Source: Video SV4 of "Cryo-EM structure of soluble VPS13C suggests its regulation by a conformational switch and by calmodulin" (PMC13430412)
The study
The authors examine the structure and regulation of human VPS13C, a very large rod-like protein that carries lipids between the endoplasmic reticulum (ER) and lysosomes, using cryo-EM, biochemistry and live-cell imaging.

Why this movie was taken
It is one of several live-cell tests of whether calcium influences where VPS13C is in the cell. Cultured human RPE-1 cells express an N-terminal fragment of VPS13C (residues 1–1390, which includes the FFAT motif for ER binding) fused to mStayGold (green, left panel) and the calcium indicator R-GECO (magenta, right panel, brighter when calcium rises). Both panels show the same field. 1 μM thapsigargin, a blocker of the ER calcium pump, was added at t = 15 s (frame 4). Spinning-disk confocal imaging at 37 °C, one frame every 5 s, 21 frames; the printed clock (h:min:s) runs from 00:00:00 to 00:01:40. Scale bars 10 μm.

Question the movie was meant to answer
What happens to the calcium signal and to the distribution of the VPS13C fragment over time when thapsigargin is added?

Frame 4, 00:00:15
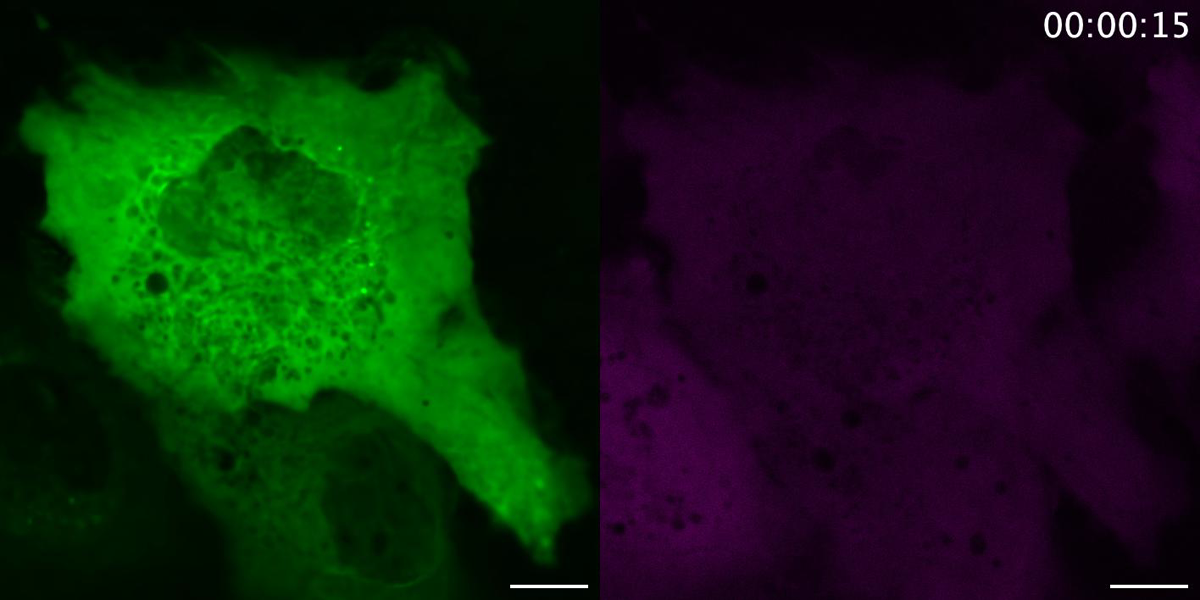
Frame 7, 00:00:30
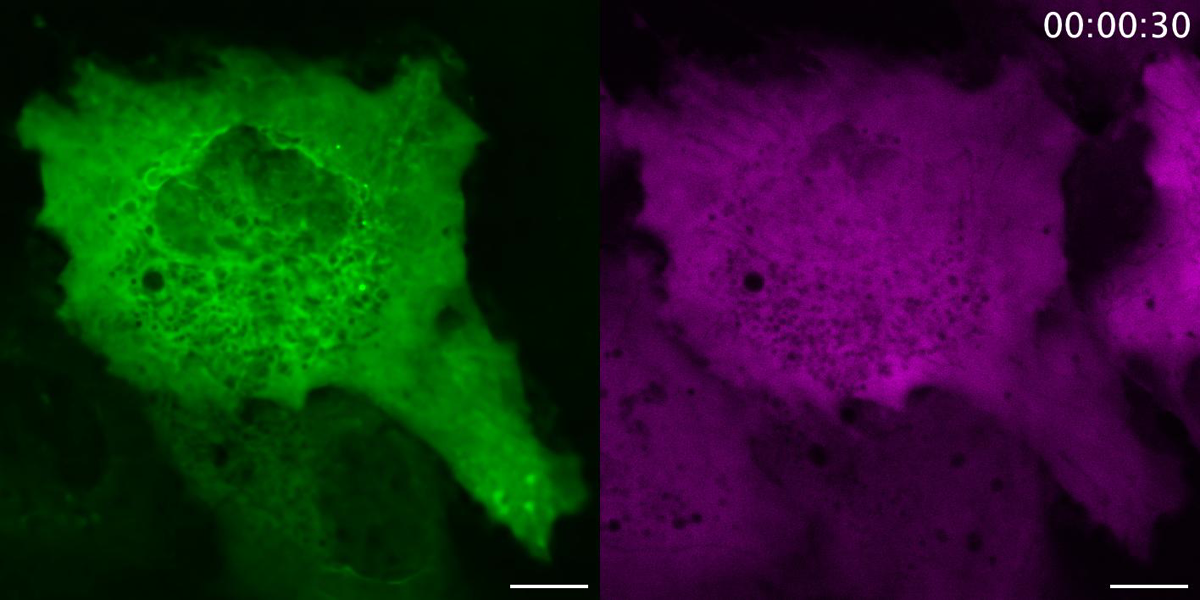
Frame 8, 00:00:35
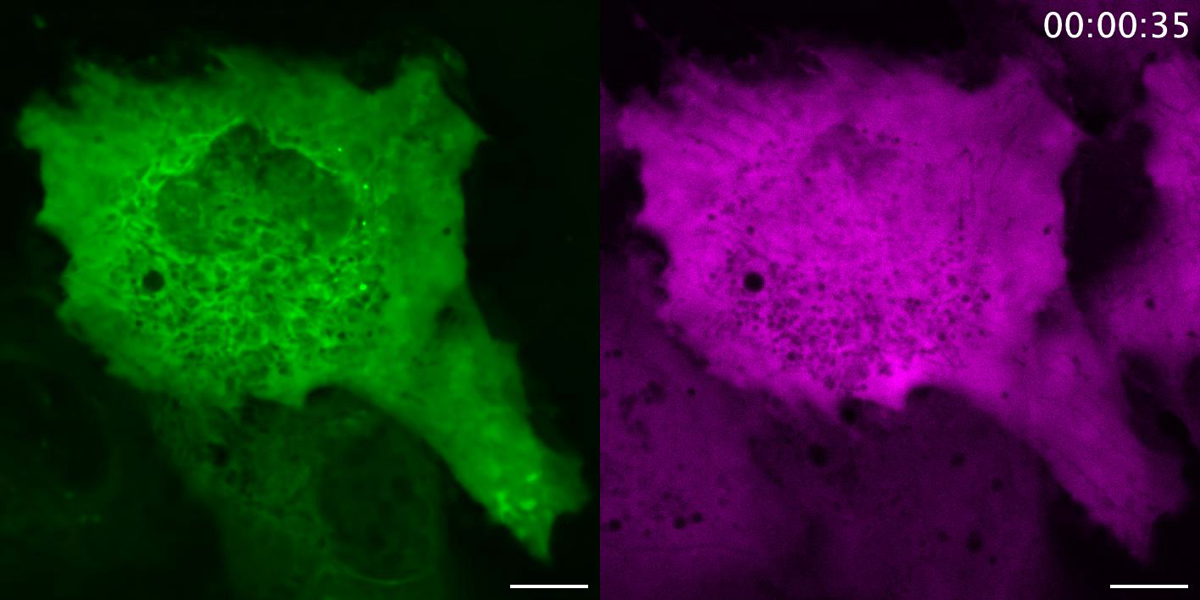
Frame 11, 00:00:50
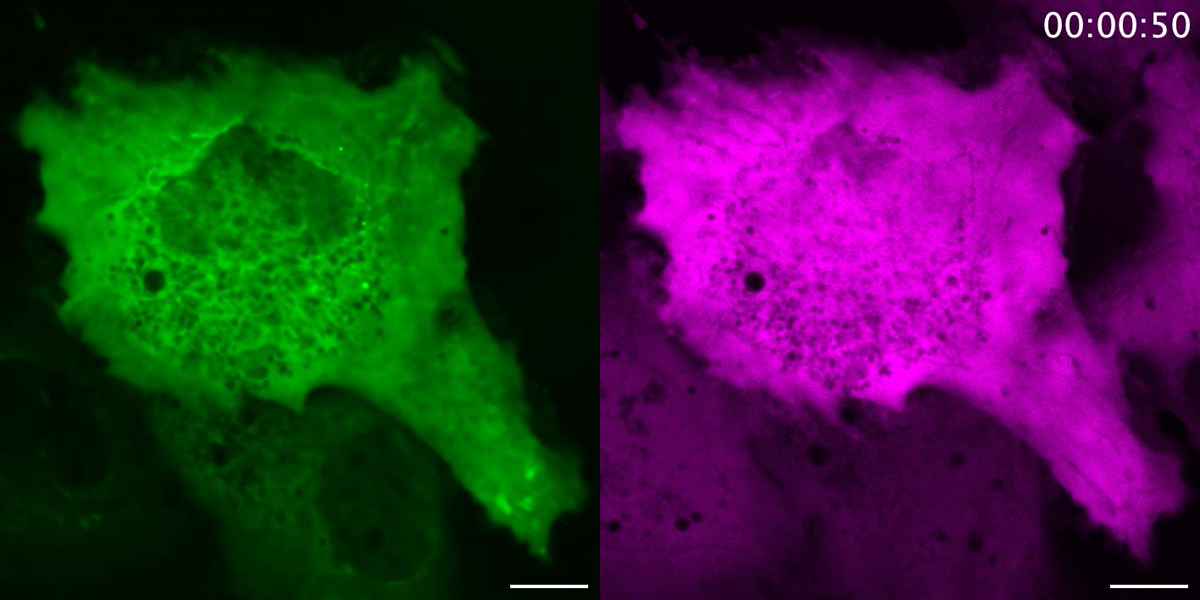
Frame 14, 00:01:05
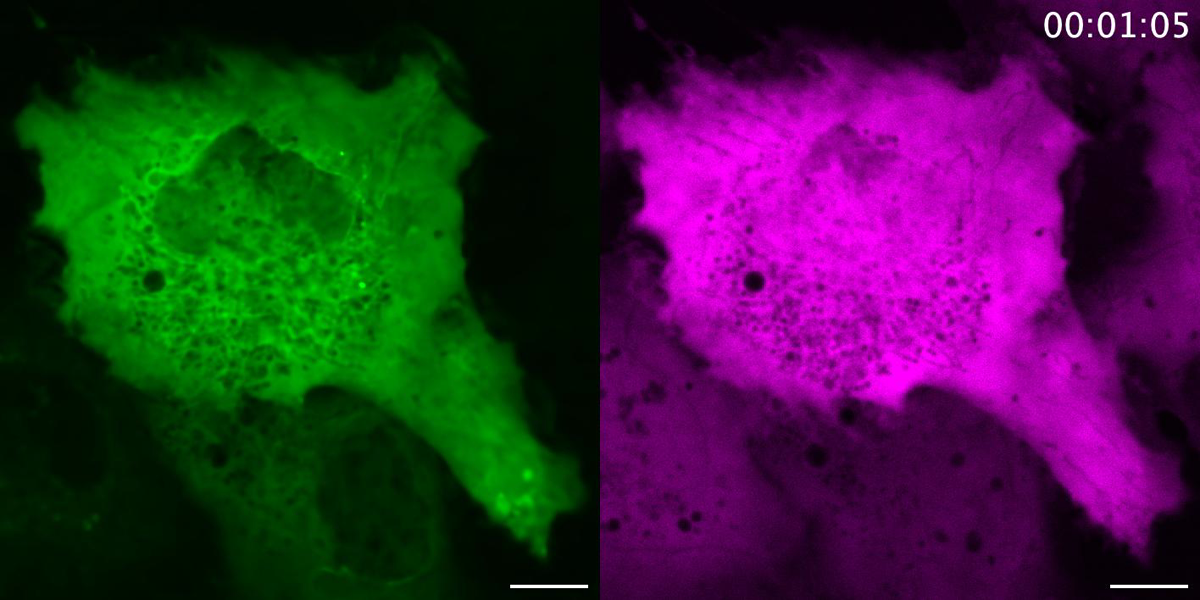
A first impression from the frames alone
Two response shapes: steep transients and a slow ramp. Seen: the central cell shows a slow foot, a sharp acceleration at 30-35 s, a short plateau and a decline; the right-hand cell shows an even faster transient. The lower-left cell only ramps slowly, to about twice its resting signal. Known: SERCA block unmasks a passive leak, and IP3 receptors can amplify calcium release. Inference: the ramp may be close to pure leak, while the steep cells may add regenerative release, possibly triggered by the mechanical disturbance or ATP release at addition, since all cells shift between 15 and 20 s. Without a vehicle control, the calcium rise is not necessarily caused by thapsigargin alone.

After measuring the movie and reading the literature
Neighbouring cells answer the calcium drug at different speeds
After a drug that blocks calcium storage was added, one of four measured cells brightened almost at once, one after a short build-up and two only slowly, but part of the slow cells' first step is optical and nothing in the movie shows that two different mechanisms are at work.

No vehicle, ATP-scavenger or IP3-receptor experiment exists in the movies, so any statement about cause is inference. This report covers four cells in one movie.

Thapsigargin blocks the pump that refills the ER, so calcium leaks into the cytosol. The first reader saw different response shapes and suspected that some cells add regenerative release, or react to the pipetting.

The difference is real in these four cells. The central cell climbs from 1.5-fold at 20 s to 5.7-fold at 35 s, peaks at 7.4-fold and declines. The right-hand cell makes about half or more of its rise within one frame of addition. The lower-left cell creeps to about 2.4-fold and is still rising at the end; a fourth, bottom-middle, levels off at 1.9-fold.

Two details change the reading. The right-hand cell was already dimming by about a quarter before addition, so it was active beforehand. And the shared step at 15-20 s is partly optical: green fluorescence and sharpness step too, and the lower-left cell's red/green ratio shows almost no step, followed by a genuine ramp. A small early rise does survive in bottom-middle.

The other movies do not show this split. In SV3, 0 of 34 HEK segments respond within seconds and 1 of 34 is still rising after 85 s; half-rise times form one population, although rise durations mildly favour two because of two or three slow segments. The HEK cells are visibly jolted at addition without an immediate surge. SV1's one cell rises over tens of seconds.

Evidence against my reading: a calcium-feedback term fits the central cell better than leak alone in 3 of 3 regions, also after optical correction, and hardly helps in lower-left. That leans towards the reader. But slow bottom-middle prefers feedback as well, parameters sit at limits and indicator constants are assumed, so the models do not separate two mechanisms. The tail's 7-s lag fits diffusion or a slow wave equally.

The nearest paper opened, in HEK-293, explains basic thapsigargin transients by leak plus clearance; mechanical waves are established in another pigment-epithelium line. What is left is the unequal timing of four RPE-1 cells. The source paper's Fig. S5F plots only this movie's field average, which hides that; the passages read mention no live vehicle control. Its localisation conclusion is not touched. The caution that the rise need not come from thapsigargin alone is fair, chiefly for one cell of four. The two-mechanism reading remains untested.

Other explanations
1. Regenerative release in the steep central cell and pure leak in the lower-left cell (reader): about 25%, raised after a check. For: convex rise; feedback preferred in 3 of 3 central ROIs but negligible in lower-left; time gradient in the central cell (t50 29.5 s bottom, 31.2 s nucleus, 36.7 s tail tip, about 34 micrometres in 7 s). Against: bottom-middle, also slow, prefers feedback; the gradient is equally given by diffusion or weaker release in a thin tail; lower-left may simply be late. No receptor test.
2. Mechanical or ATP trigger at addition: about 40% for the right-hand cell, 10% for the central cell. For: first frame after addition; mechanically induced waves in ARPE-19. Against: in SV3 the jolt is visible at frame 8, yet cell signal just afterwards is unchanged (median 1.01 of pre-addition; 4 of 34 above 1.2, maximum 1.29) and no surge follows at once.
3. Spontaneous next transient in the right-hand cell, about 20%: it was already active; SV1's field also has a small bump before addition (Fig. S5A). One event cannot decide.
4. Optical step: shown for the first lower-left step; excluded for the 7x and 4x responses.
5. Expression or resting calcium: lower-left starts brighter (raw 56 against 35), which can compress F/F0; it does not by itself explain the timing.
6. Uneven drug arrival: plausible, untestable here.

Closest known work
NEAREST: PMC10083721 (opened). 1 micromolar thapsigargin in HEK-293; upstroke before substantial ER depletion, about 6% depletion suffices, leak plus clearance explains the basic transient, external entry amplifies it. Same: drug, dose, surge. Differs: HEK, FURA-2, averages; passages read do not compare shapes of neighbouring cells. Left as new: only the unequal time courses of 4 RPE-1 cells in one field, including 1 that was active before addition.
PMC4466493 (opened): mechanically induced waves in ARPE-19, modelled with stretch channels, secreted ligand/P2Y2, IP3 receptors, gap junctions. Same: mechanism proposed for the fast cell. Differs: micropipette perforation, other line.
PMC5640625 (opened): astrocyte waves with persistent and transient components, tested with thapsigargin, U73122, Xestospongin C, apyrase. Same: two shapes in one field. Differs: astrocytes, drug as pretreatment.
Searches on IP3 receptors, single-cell variability and RPE-1 gave no direct match in titles or abstracts.

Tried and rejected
Display gamma or clipping as cause: rejected. Uniform camera or room-light offset at frame 5: rejected, distant red background stays 5-7, green background moves 1-3. The first 'background' ROI of a check took glow from the right-hand cell and was dropped. Early t10 values of 8-12 s in a check were the frame-8 jolt; a check repeats the count with those frames left out. Leak against feedback: a check (uncorrected) and a check (corrected); both lean to feedback in the central cell, neither is decisive. Red/green in the right-hand cell is unusable (green near zero, possible bleed-through).

